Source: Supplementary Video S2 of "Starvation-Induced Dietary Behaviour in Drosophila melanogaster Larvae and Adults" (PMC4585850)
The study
The authors deprive Drosophila melanogaster larvae and adults of their usual food, offer them other possible food sources, and record their behaviour under a stereomicroscope.

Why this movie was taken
It belongs to the tests in which young larvae are given an intact adult carcass of their own species and no other food. In the described assay, 30 first-instar larvae are placed on 2% agar and, 30 minutes later, a sterilized carcass is added; vials are kept at 25 °C. Larvae in the behavioural assays are generally wild-type Canton-S; the genotype of the carcass is not stated. No fluorescent marker or added dye is described for this test; the carcass's own red eye pigment is the natural colour marker for its material. The view is a single colour image, centred in a black frame, of one adult fly on a pale surface. No clock, scale bar or labels are visible in the first and last frames; frame interval, duration and scale are not given. Whether the exact assay conditions apply to this recording is unsure.

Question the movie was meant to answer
How do larvae without other food behave towards an adult carcass of their own species, and does the carcass change over time?

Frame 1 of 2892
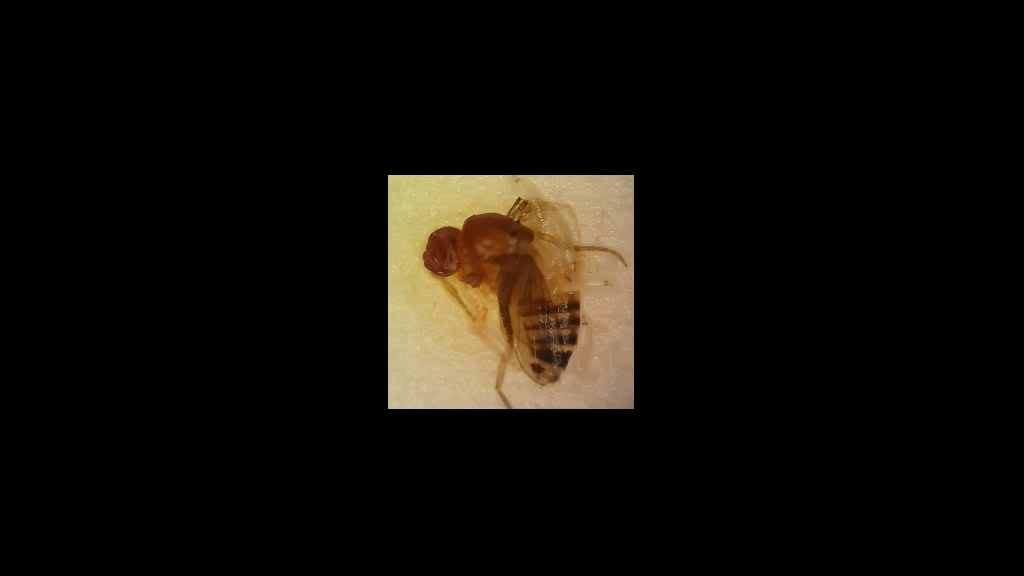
The system pairs an adult fly carcass, a closed food package, with first-instar larvae that have no other food. In life the adult's chitin-protein cuticle keeps water and tissue in and microbes out; after death it still encloses flight muscle, fat body, gut and possibly ovaries. A larva normally shovels soft, yeasty food with its paired mouth hooks, worked by head muscles, and takes in dissolved or loosened material. Tanned cuticle is a poor match for those small hooks, so the movie tests whether hunger drives larvae to gather on a carcass, breach it and feed, perhaps through thin intersegmental or neck membranes.

The carcass still looks largely whole: head, thorax and abdomen are joined, the pigmented tergite bands lie in order, and the eye holds its red pigment, with no obvious breach on the exposed side. Larvae are probably already present, because small dark marks beside the abdomen and above the thorax resemble mouthparts, one of them at the end of a pale, thin streak that could be a translucent body or its air-filled trachea. A small red spot near the abdomen's front could be eye pigment in a larval gut, which would mean earlier feeding, but one still cannot separate that from a loose fragment.

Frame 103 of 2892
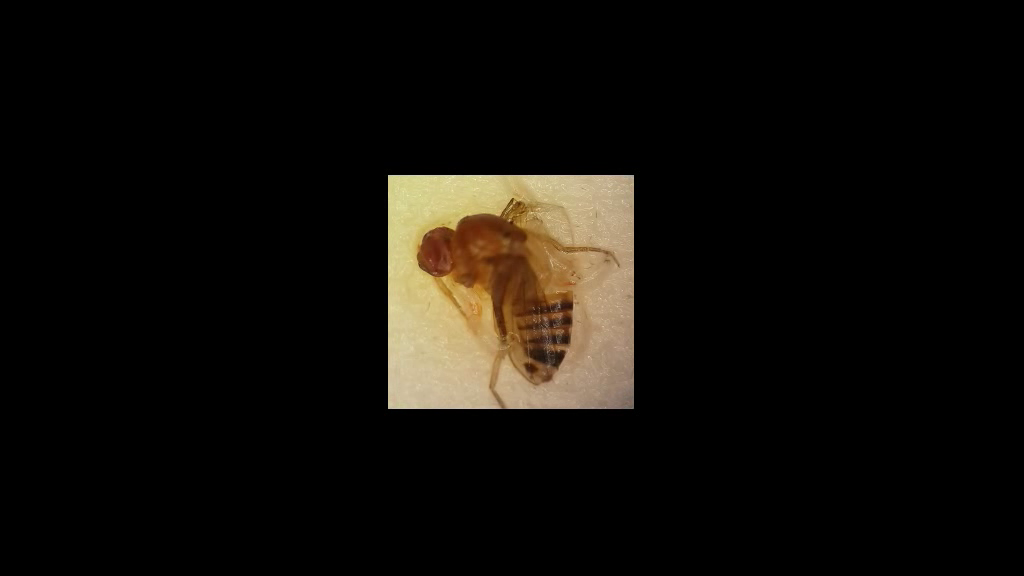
Larvae are active around the carcass rather than scattered away from it, consistent with hungry animals holding to a food source. The clearest move is made by the animal on bare agar beyond the wing: its dark, paired mouthparts first reach a little farther out, then swing round to the outstretched foot and stay beneath it, as a larva does when a head sweep ends in a new direction. The paired marks beside the abdomen, probably another larva's mouthparts and head skeleton, work forward along its flank by about one tergite band, with a faint, pale body outline behind them. That fits a larva probing the edge as it crawls. Another animal, or part of one, appears as a transparent curl over the wing margin near the hind leg.

The red spot in front of the abdomen now looks like a short streak, displaced relative to the carcass, with smaller reddish marks nearby at times. This modestly strengthens the idea of eye pigment in larval guts, although fragments being pushed about remain possible.

The carcass itself shows no new opening: head, thorax and tergites stay in order. Any feeding is probably on leaked or softened material, or through an unseen breach underneath.

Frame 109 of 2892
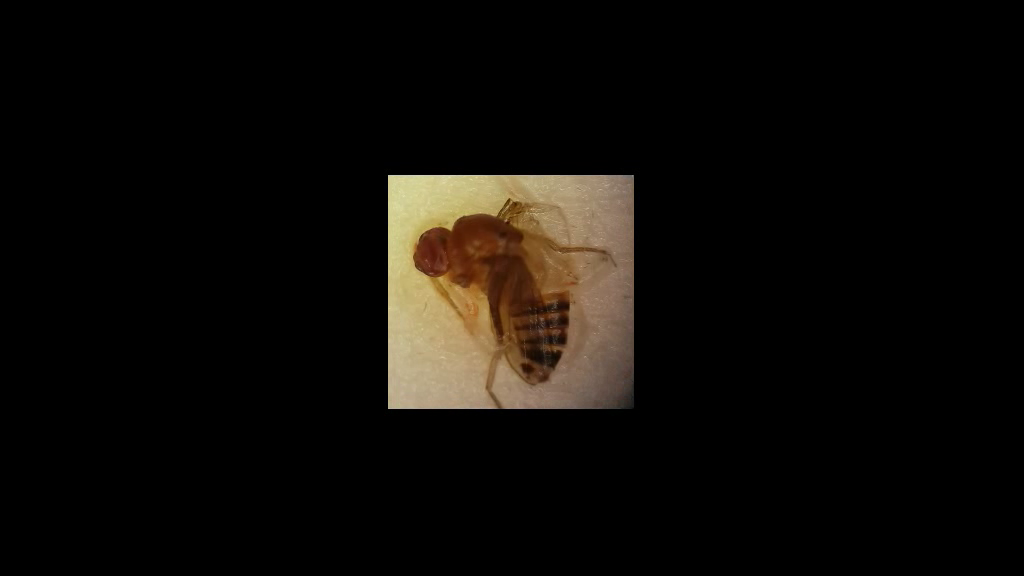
The larvae keep working at the carcass margins, while the carcass itself stays put: its small move and the dimming are shared by the whole view, so no one is dragging it. The transparent curl at the wing margin beside the leg flattens and fades, as a soft-bodied larva would when it extends or crawls under the wing. The dark mouthpart-like marks at the front of the abdomen now hold position after their earlier advance, probably because that larva has paused to probe or scrape there; its pale outline still lies along the flank.

The red streak shifts slightly outward past the front of the abdomen, which fits a coloured gut carried by a moving larva, though a pushed fragment could do the same. An orange, glistening patch beside a front leg also changes from a lobe to a loop, and may be another fed larva or exposed soft material.

The tergites, thorax and eye show no new breach, so feeding on internal tissue remains unproven.

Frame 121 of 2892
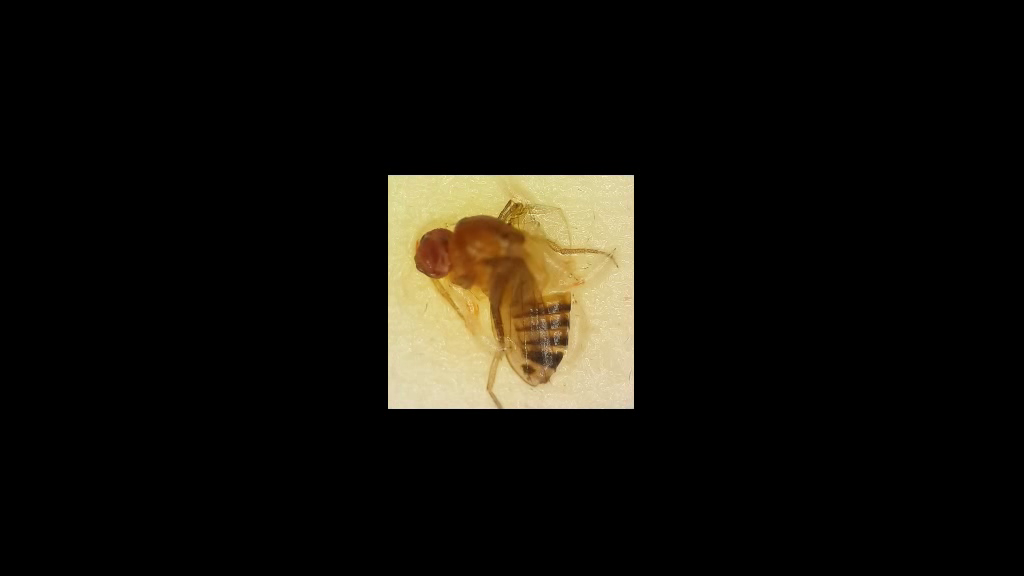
A larva beside the outstretched leg appears to crawl outward. Its dark, mouthpart-like marks move from just short of the foot to across it, and a translucent streak trails back toward the front of the abdomen. The red streak near the base of this pale band moves outward by a similar amount, well beyond the slight shift of the whole view. That coordinated movement strengthens the case for coloured material in this animal's gut, carried along as body-wall contractions pull the rear forward, though a smeared fragment remains possible.

The larva along the abdominal flank barely moves: its two dark marks stay at the front tergites and its pale, curved body keeps the same outline. It may be resting, or scraping too subtly to resolve. Hungry larvae are therefore both searching and lingering.

The carcass shows no new breach. Its paler, yellower look comes from brighter lighting, which affects the agar too, so it is not evidence of tissue loss.

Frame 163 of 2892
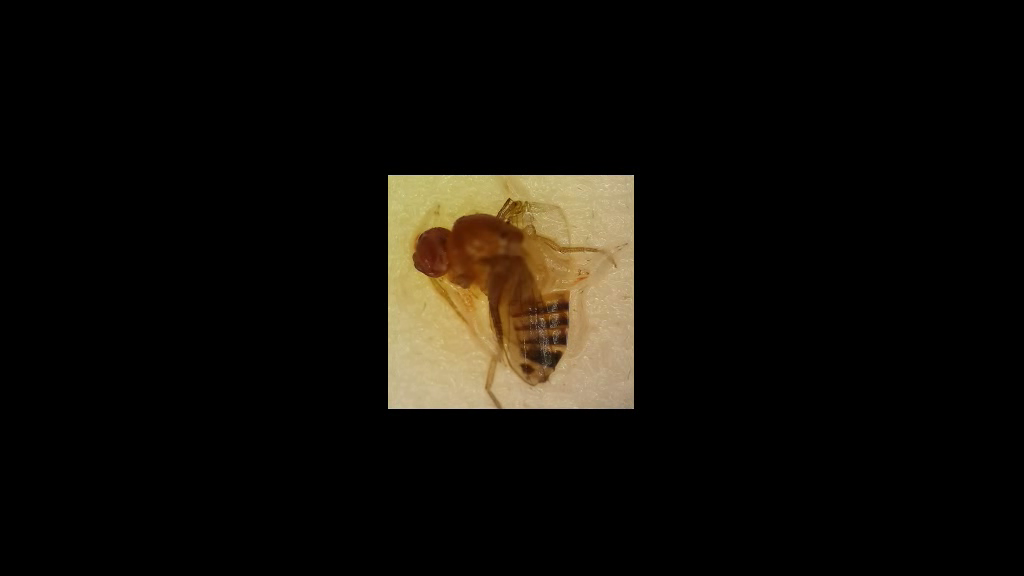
Larvae are shifting between close contact with the carcass and brief searching around it. One animal now extends from behind the fly's head: its paired dark mouthparts move from the margin between head and thorax out onto the agar, followed by a pale, tapering outline, then largely hold there. That outline runs back along the outer margin of the head to an orange patch at the front of it, so this larva is probably curled round the head with coloured gut contents in its rear; no feeding is visible.

The flank larva, nearly still before, draws its rear forward while its mouthparts swing slightly away from the tergites. This fits a shortening body wall and a head sweep, the way larvae sample for chemical cues. Near the outstretched leg, the searching larva pushes its mouthparts beyond the foot, and the red streak again moves outward with it, further favouring gut contents over a loose fragment. Separate dark marks beside the streak suggest another larva.

The exposed cuticle and red eye remain intact. If the red material is ingested pigment, it was probably eaten earlier or reached from a hidden side.

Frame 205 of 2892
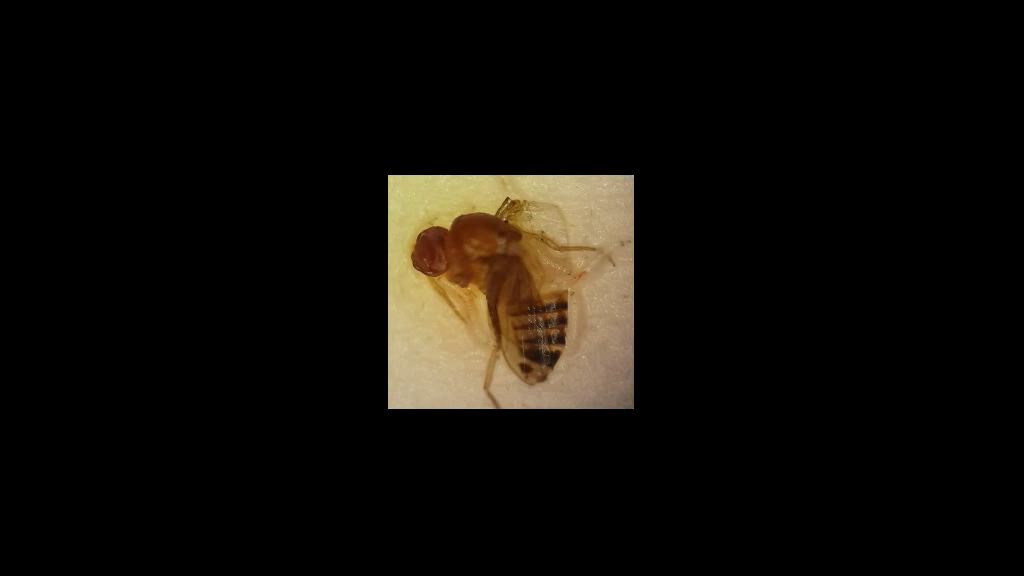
The larvae are mostly probing from anchored positions, with little travel: each keeps its rear near the carcass while its front reaches out and draws back. The animal behind the head first stretches a little farther onto the agar, then withdraws until its dark mouthparts sit close to the head margin, as if it had sampled bare agar and returned.

The flank larva's body stays curved against the tergites while its mouthparts swing forward, pull back and then touch the abdomen's front corner. Such repeated strokes could be scraping or taking up fluid where the wall may be thinner, but swallowing cannot be seen.

Near the wing base, a rounded, translucent bump disappears and dark mouthpart-like marks appear along the upper leg, probably another larva turning. The marks beside the red streak shift back toward the carcass while the streak hardly moves, supporting a separate animal there. The outer larva's mouthparts remain beyond the foot.

The visible cuticle and eye remain unbreached.

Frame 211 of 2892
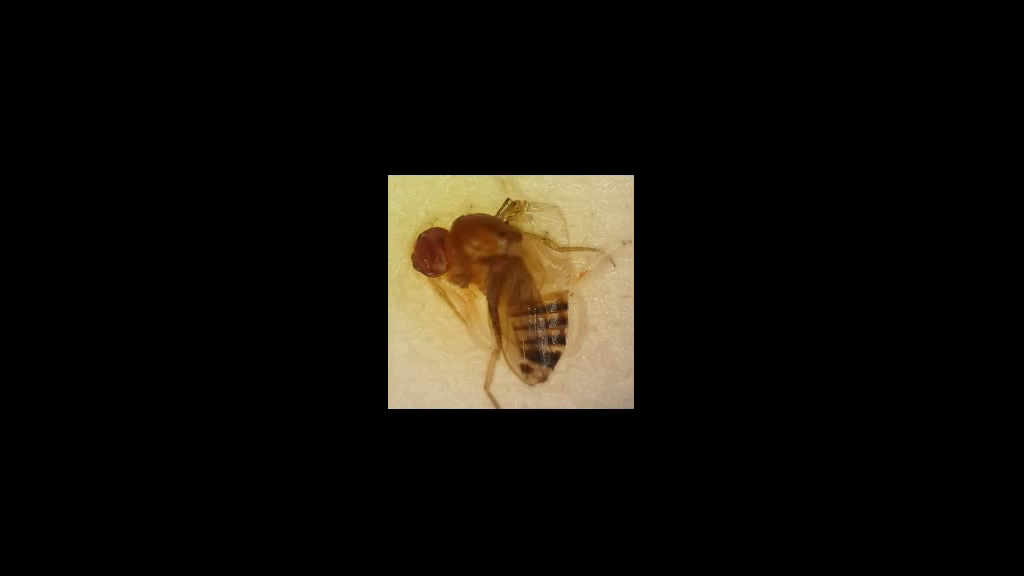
The larvae are holding their feeding or probing positions, and only small parts of their bodies move over this very short interval. Along the flank, the larva's pale, curved body stays against the tergites with its rear in place, while its dark mouthparts draw slightly closer to the abdomen's front corner. A small head retraction like this fits scraping or sipping at the edge, although resting with minor head movement would look similar.

Beside the outstretched leg, the red streak slides a little farther outward while the dark marks past the foot barely advance. If both belong to one larva, its gut contents are probably being carried forward as the body wall shortens behind a nearly stationary head, but this shift is too small to exclude a fragment. The separate mouthpart-like marks beside the streak lag behind it and grow fainter, again suggesting a different animal.

The tergites, thorax and eye show no opening. The carcass looks paler because the whole view has brightened, not because it has lost tissue.

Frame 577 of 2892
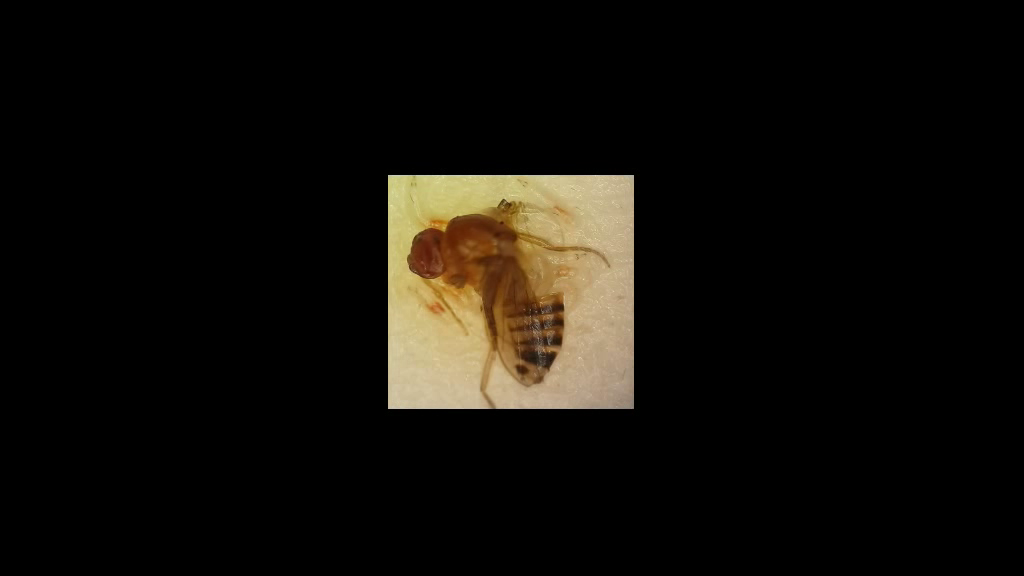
Several larvae are now leaving feeding or sheltering sites around the carcass, apparently carrying its pigment inside them. A larva that had been under the thorax pushes its mouthparts out at the dorsal margin, swings them past the neck and crawls far out onto the agar; only then does an orange-red streak slide out at the head-thorax margin, at the rear of its pale body. The animal curled round the head probably turns the other way: the orange patch at the front of the head disappears, mouthparts probe the agar beyond it, and a red loop then comes out below the head and moves past the front leg. The outer larva turns from the foot toward the wing, and its red streak follows the mouthparts across the leg. Loose fragments would not trail behind mouthparts this way, so ingested eye pigment seen through a clear body wall is now the best reading, perhaps taken from the hidden side of the head or through the neck.

The flank larva crawls forward around the abdomen's front corner, leaving the tergites bare, so that wall was probably only a stopping place. An orange patch beyond the corner may be its gut or another larva's.

The exposed eye and cuticle remain unbreached, and no bite is visible.

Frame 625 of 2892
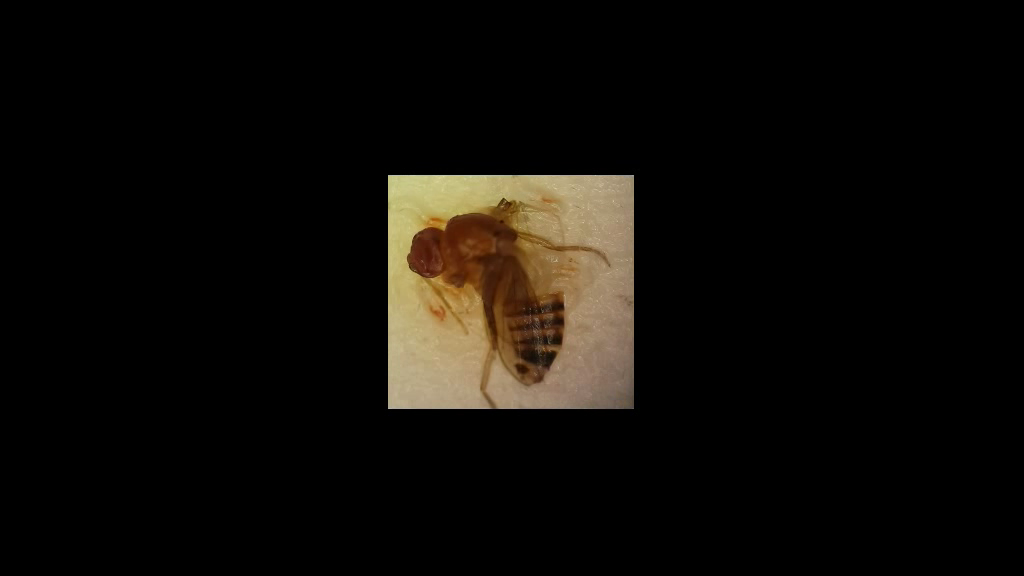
The larvae alternate between leaving the carcass and returning to it, still using it as a base for searching. The animal beyond the outstretched hind leg makes the clearest departure: its mouthparts reach the far edge of view, and its red streak follows past the wing and draws into a shorter bar. Coloured material moving with the body again fits gut contents.

The larva behind the head stays stretched for most of the interval, then sweeps its mouthparts sideways toward the front of the fly and pulls back, while the orange-red streak stays at the head-thorax margin. This is probably a cast-and-withdraw head sweep with the tail end anchored. Another larva briefly curls out beside the wing, near the front leg, and is mostly hidden again by the end.

Below the hind leg, an orange loop becomes parallel streaks, perhaps a gut being stretched or reoriented by body contractions. Farther out, mouthparts beside the abdomen probe agar without approaching it. The exposed eye and cuticle remain unbreached; the late darkening is from lighting.

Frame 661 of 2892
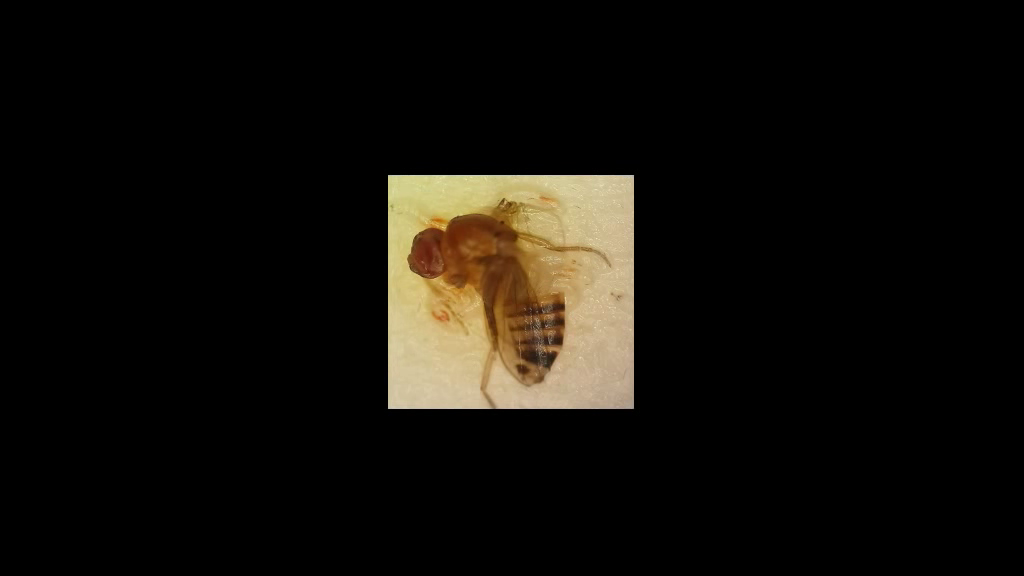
The larvae are now mostly reaching and re-contacting from anchored bodies, still tied to the carcass. The animal beside the abdomen, which had been probing agar, swings its mouthparts a short step toward the tergites and then holds; a head sweep that turns it back toward the food would look like this.

Under the fly's head, the red loop bends into a three-like shape and shifts slightly toward the front leg. The leg's outline is broken by pale, translucent material with dark mouthpart-like marks, so at least one larva is probably crawling across it. A loop that changes shape in place fits a filled, flexible gut better than a solid fragment.

The larva behind the head reaches out again at the end: its mouthparts reappear far out on the agar while its orange-red streak barely leaves the neck margin. Near the wing, a curved, pale outline and a thin dark mark appear while the red streak stays put, probably the departing larva bending back.

The visible cuticle and eye remain unbreached.

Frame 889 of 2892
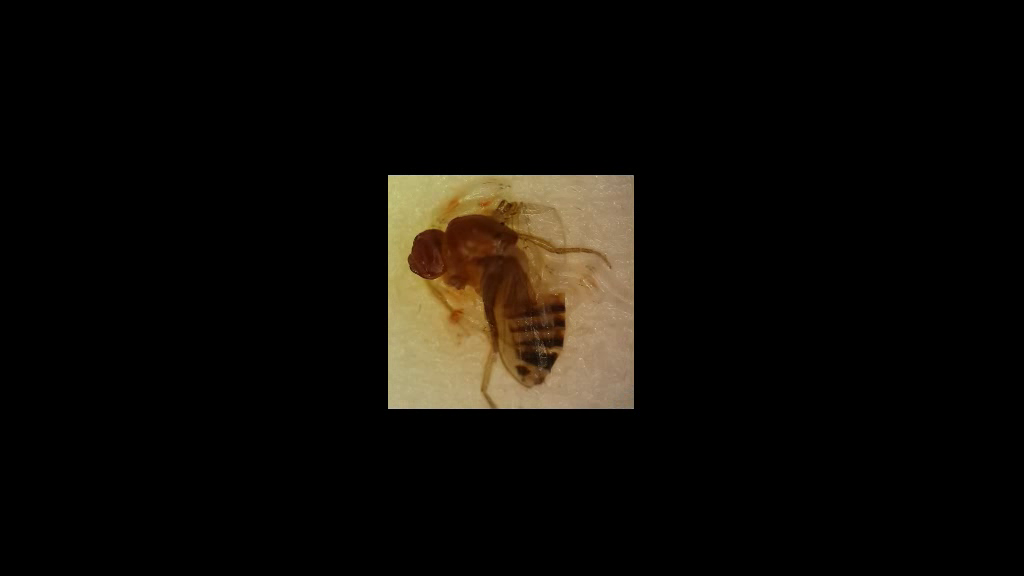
The fed larvae are relocating around the carcass without abandoning it, and one larva climbs onto the abdomen. A translucent animal from the waist brings its mouthparts over the front tergites, then stretches tailward across about two bands, its glistening body hiding the normal sheen of the cuticle. Its mouth hooks meet tanned plates there, but no scrape or swallow is visible.

The animal behind the head withdraws from the agar and doubles back alongside the thorax; its mouthparts then push toward the wing, and only afterwards does its orange-red streak leave the neck margin and follow. This head-first, rear-later sequence fits a crawling wave drawing up a filled gut. The animal that had departed past the wing comes back the other way, its streak retracing its path toward the thorax, so the two pass side by side. Leaving was a search excursion, perhaps ended by food odour or taste.

Beyond the abdomen, the turning larva comes right round: its pale body now trails out on the agar and its mouthparts lead back to the hind foot. Under the head, the red loop compacts against the front leg, while mouthpart-like marks appear at the wing edge nearby.

The exposed cuticle and eye show no breach; the carcass darkens with the lighting.

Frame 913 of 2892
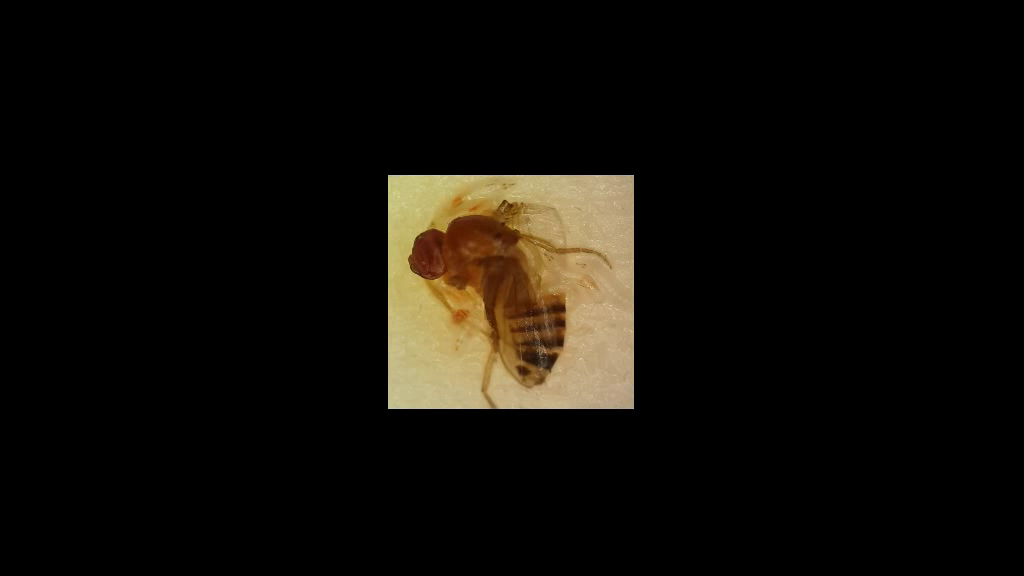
The fed larvae keep crawling around the carcass, and their gut contents show how the bodies move. Along the thorax, the returning animal's red streak slides farther toward the head, quickly at first and then little, as in a contraction wave followed by a pause. The other animal's streak, which had just left the neck margin, shortens and draws in toward its mouthparts, which advance only slightly. A body wall shortening behind a nearly fixed front would bunch a filled gut this way, and the opposite directions of the two streaks rule out simple drift.

On the abdomen, the translucent larva stretches about one tergite band farther toward the tail, still crossing rather than stopping at one spot. Under the head, the red loop stays compact while moving slightly along the front leg toward the abdomen. Near the hind leg, one set of mouthparts moves up to the leg while the orange streaks beyond the abdomen hardly move, so that animal is probably probing.

The exposed eye and cuticle stay unbreached; the brightening is lighting, so ongoing ingestion remains unseen.

